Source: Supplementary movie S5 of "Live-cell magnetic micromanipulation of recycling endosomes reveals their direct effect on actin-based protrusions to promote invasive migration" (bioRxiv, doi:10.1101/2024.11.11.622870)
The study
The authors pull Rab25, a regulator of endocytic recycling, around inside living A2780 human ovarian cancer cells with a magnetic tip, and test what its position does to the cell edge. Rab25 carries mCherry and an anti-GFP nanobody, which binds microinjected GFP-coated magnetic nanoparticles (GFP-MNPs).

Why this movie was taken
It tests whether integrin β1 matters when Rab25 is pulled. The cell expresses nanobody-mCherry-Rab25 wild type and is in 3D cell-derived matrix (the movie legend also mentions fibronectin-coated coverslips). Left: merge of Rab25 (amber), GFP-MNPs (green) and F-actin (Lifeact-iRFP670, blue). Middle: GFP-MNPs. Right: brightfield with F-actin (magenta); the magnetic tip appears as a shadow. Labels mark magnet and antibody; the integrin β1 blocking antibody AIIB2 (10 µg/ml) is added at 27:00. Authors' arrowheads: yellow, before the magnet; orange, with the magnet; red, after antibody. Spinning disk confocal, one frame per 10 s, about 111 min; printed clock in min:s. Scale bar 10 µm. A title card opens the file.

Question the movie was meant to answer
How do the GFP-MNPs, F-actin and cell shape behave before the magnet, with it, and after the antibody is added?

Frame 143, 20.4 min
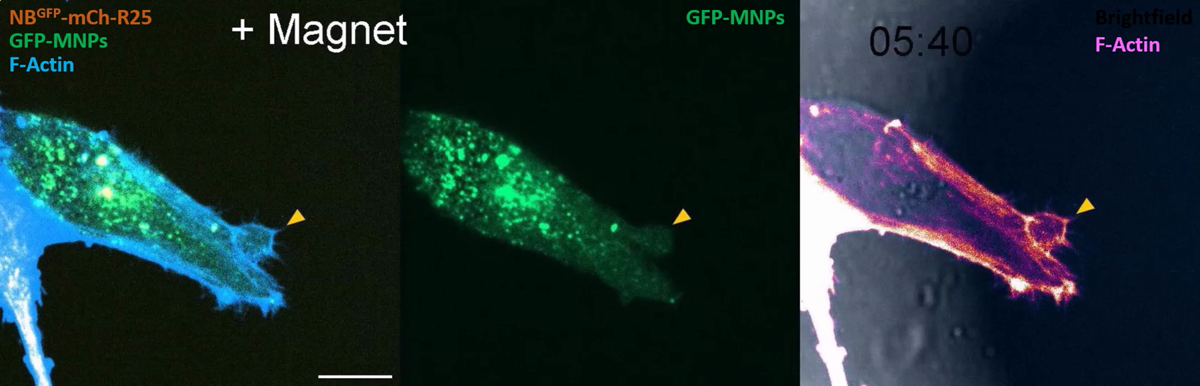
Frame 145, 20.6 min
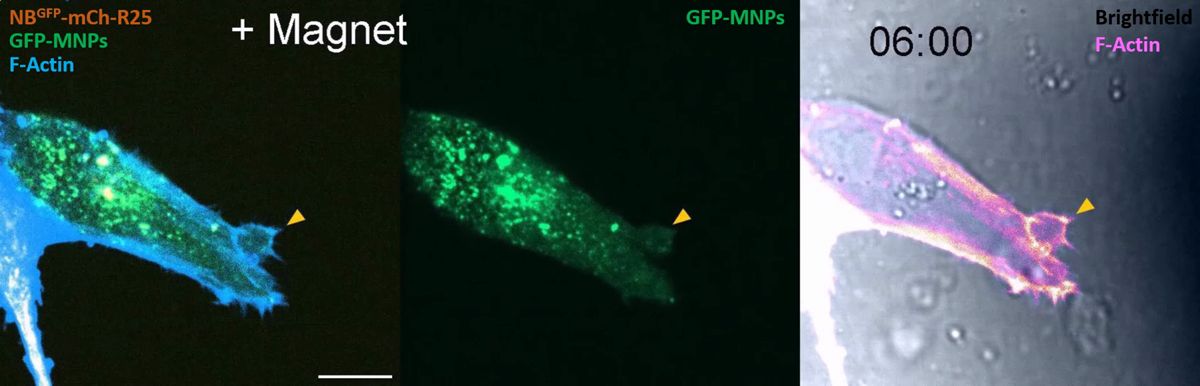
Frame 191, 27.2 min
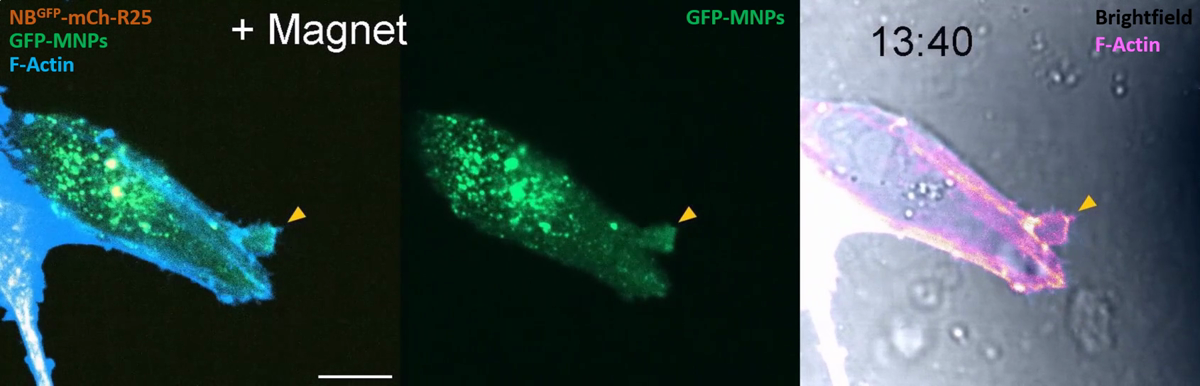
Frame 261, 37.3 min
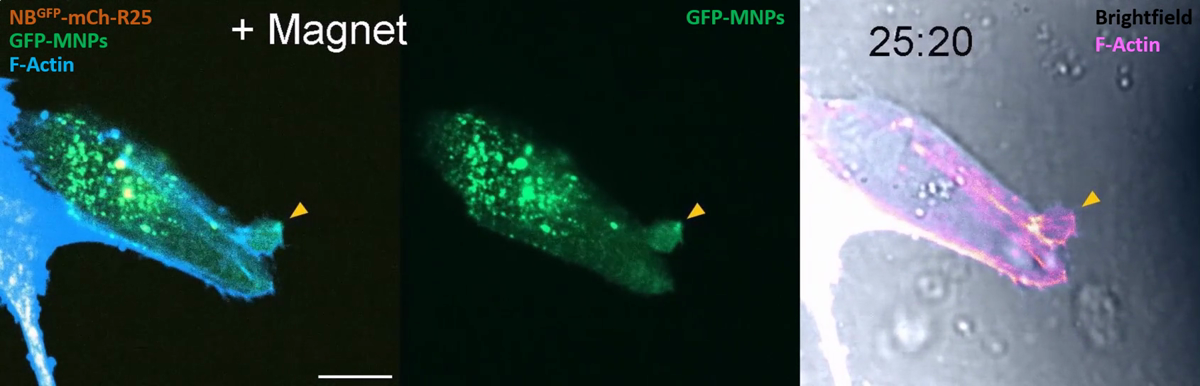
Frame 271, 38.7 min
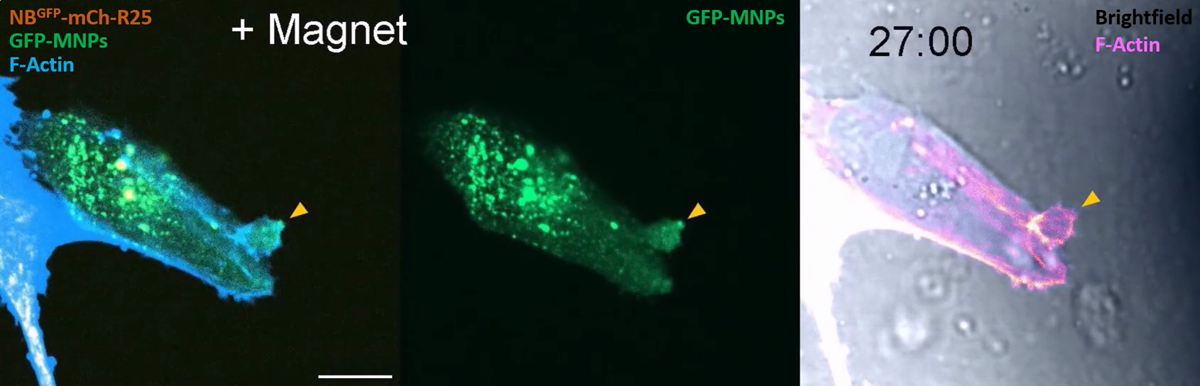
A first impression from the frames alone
Particles gather at the edge with the magnet, but F-actin and reach do not increase, so this cell gives little magnet-driven protrusion for AIIB2 to inhibit. Seen: from about 06:00 to 27:00 the GFP-MNP signal in the upper lobe rises well above the process behind it. The lobe rounds and swaps spikes for a rim but gains under about 1 µm, and the lower lobe loses ground. Authors' claim: AIIB2 inhibits protrusion driven by Rab25. Inference: particle arrival was not sufficient for growth here even with β1 unblocked. Possible reasons are too little Rab25 on these particles, too short a pull, or a front already mechanically stalled. The authors' arrowhead moves from the lower lobe before the magnet to the upper lobe afterwards, so tip positions at the arrowheads do not track one structure.

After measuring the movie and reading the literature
Magnet pull: small advance in one cell
In the one cell filmed, pulling Rab25-bound particles towards one of two front lobes was followed after about five minutes by an advance of about 1 micrometre without a rise in actin density, while the other lobe stopped growing and drew back; whether the magnet caused either change is untested.

What could not be tested comes first. There is one cell, no magnet-only or control-antibody cell, and no raw stack. Cause is therefore open; what follows is what one cell did.

The first reader said particles arrive but neither reach nor F-actin increases. The particle part is right. Upper-lobe GFP more than doubles and its ratio to the process goes from 0.61 to 1.51, with a half-time of about 220 s, nearer the authors' membrane-bound Rab25 (about 352 s) than their diffusible controls (about 20 s). This suggests endosome-bound particles, but Rab25 colour is not detected in the lobe and is almost blank in the authors' kymograph before antibody.

The reach part is too strong. With spikes removed, the lobe hardly moves for five minutes, advances 1.4 um over nine, then stops; the net gain is 0.7 to 1.4 um in 15 of 15 usable measurements. Contrary measurements: raw spike tips show no net gain, one high threshold gives the opposite sign, and the actin band at the base moves forward further than the tip, so the lobe shifts and rounds rather than lengthens.

Lifeact density does not rise. How far it falls depends on how GFP is removed from the merged colours, and total lobe actin could have grown with area, up to about 28% (arithmetic). 'No actin increase' holds for density only.

The lower lobe had been extending, with a last jump of about 1.1 um in the 40 s of magnet approach, then reversed in the next sampled frame and lost 2.3 um from its peak. The authors describe temporary contraction, about five minutes of adaptation, then growth. The lag fits; the lasting retreat was not found in the passages read. Against a Rab25 effect, this retreating lobe also gained particles, and its excursion before the magnet equals the later gain of the other lobe.

In Movie S4, the only other movie measured, a tip moved about 3.8 um and fell back when the magnet was moved away, so larger growth is detectable.

Fig. S8G plots this cell, shows the same slight step and labels it growth. The arrowhead switch is real but declared in the legend. The reader is right that there is little magnet-side growth here for the antibody to inhibit, wrong that there is none, and the movie does not show that particle arrival is insufficient. Low novelty: a weak example of a published effect, or ordinary front exchange.

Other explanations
1. Spontaneous exchange of dominant front (about 35%). For: excursion of the same size in the 5.7 min before the label; loaded lower lobe withdrew; one event. Against: reversal within one 20 s sample of magnet arrival.
2. True non-response, arrival insufficient as the first reader says (about 15%). For: small gain, no actin density rise, lower lobe loads and retreats. Against: stepwise advance in 15 of 15 usable measurements. Of the reader's three reasons, too little Rab25 is untested (no red excess, but slow kinetics); too short a pull is weakened by the plateau after frame 231; mechanical stall is untested.
3. Rounding, thickness or focus change as the whole cause (about 5%). For: single plane, rounder lobe, raw spike tips unchanged. Against: GFP doubles while Lifeact does not rise.

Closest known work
Nearest opened: PMC12227070 (passages), the journal version of this study: same experiment and claim; contraction then growth reported for endogenous Rab25. Left over: size and timing in this cell, and the lower-lobe reversal, n = 1. PMC10150694 (passages opened): competing neutrophil fronts, one wins and the other retracts, mediated by mechanical stretching; no magnet or Rab25. PMC3507630 (search abstract only): Rab25, integrin recycling and invasion; no local pulling.

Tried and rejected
Raw spike tips as reach (filopodia dominate; they show no net gain and are reported as contrary). Bright-field debris for drift (tip shadow alters contrast). Threshold 100 (opposite sign; presumed mask change). Red regression as a Rab25 assay (negative residuals). Division by process Lifeact as bleach correction: process changed little, and the lobe fall is sensitive to GFP subtraction, so only 'no density rise' is kept. S4 area (unstable segmentation, 270-920 um2; only tip position used). Intensities across 271 -> 273 are not compared: process GFP jumps 65 -> 120 and body red 99th percentile 130 -> 232 in one sampled frame at antibody addition, consistent with refocus, acquisition change or a gap.

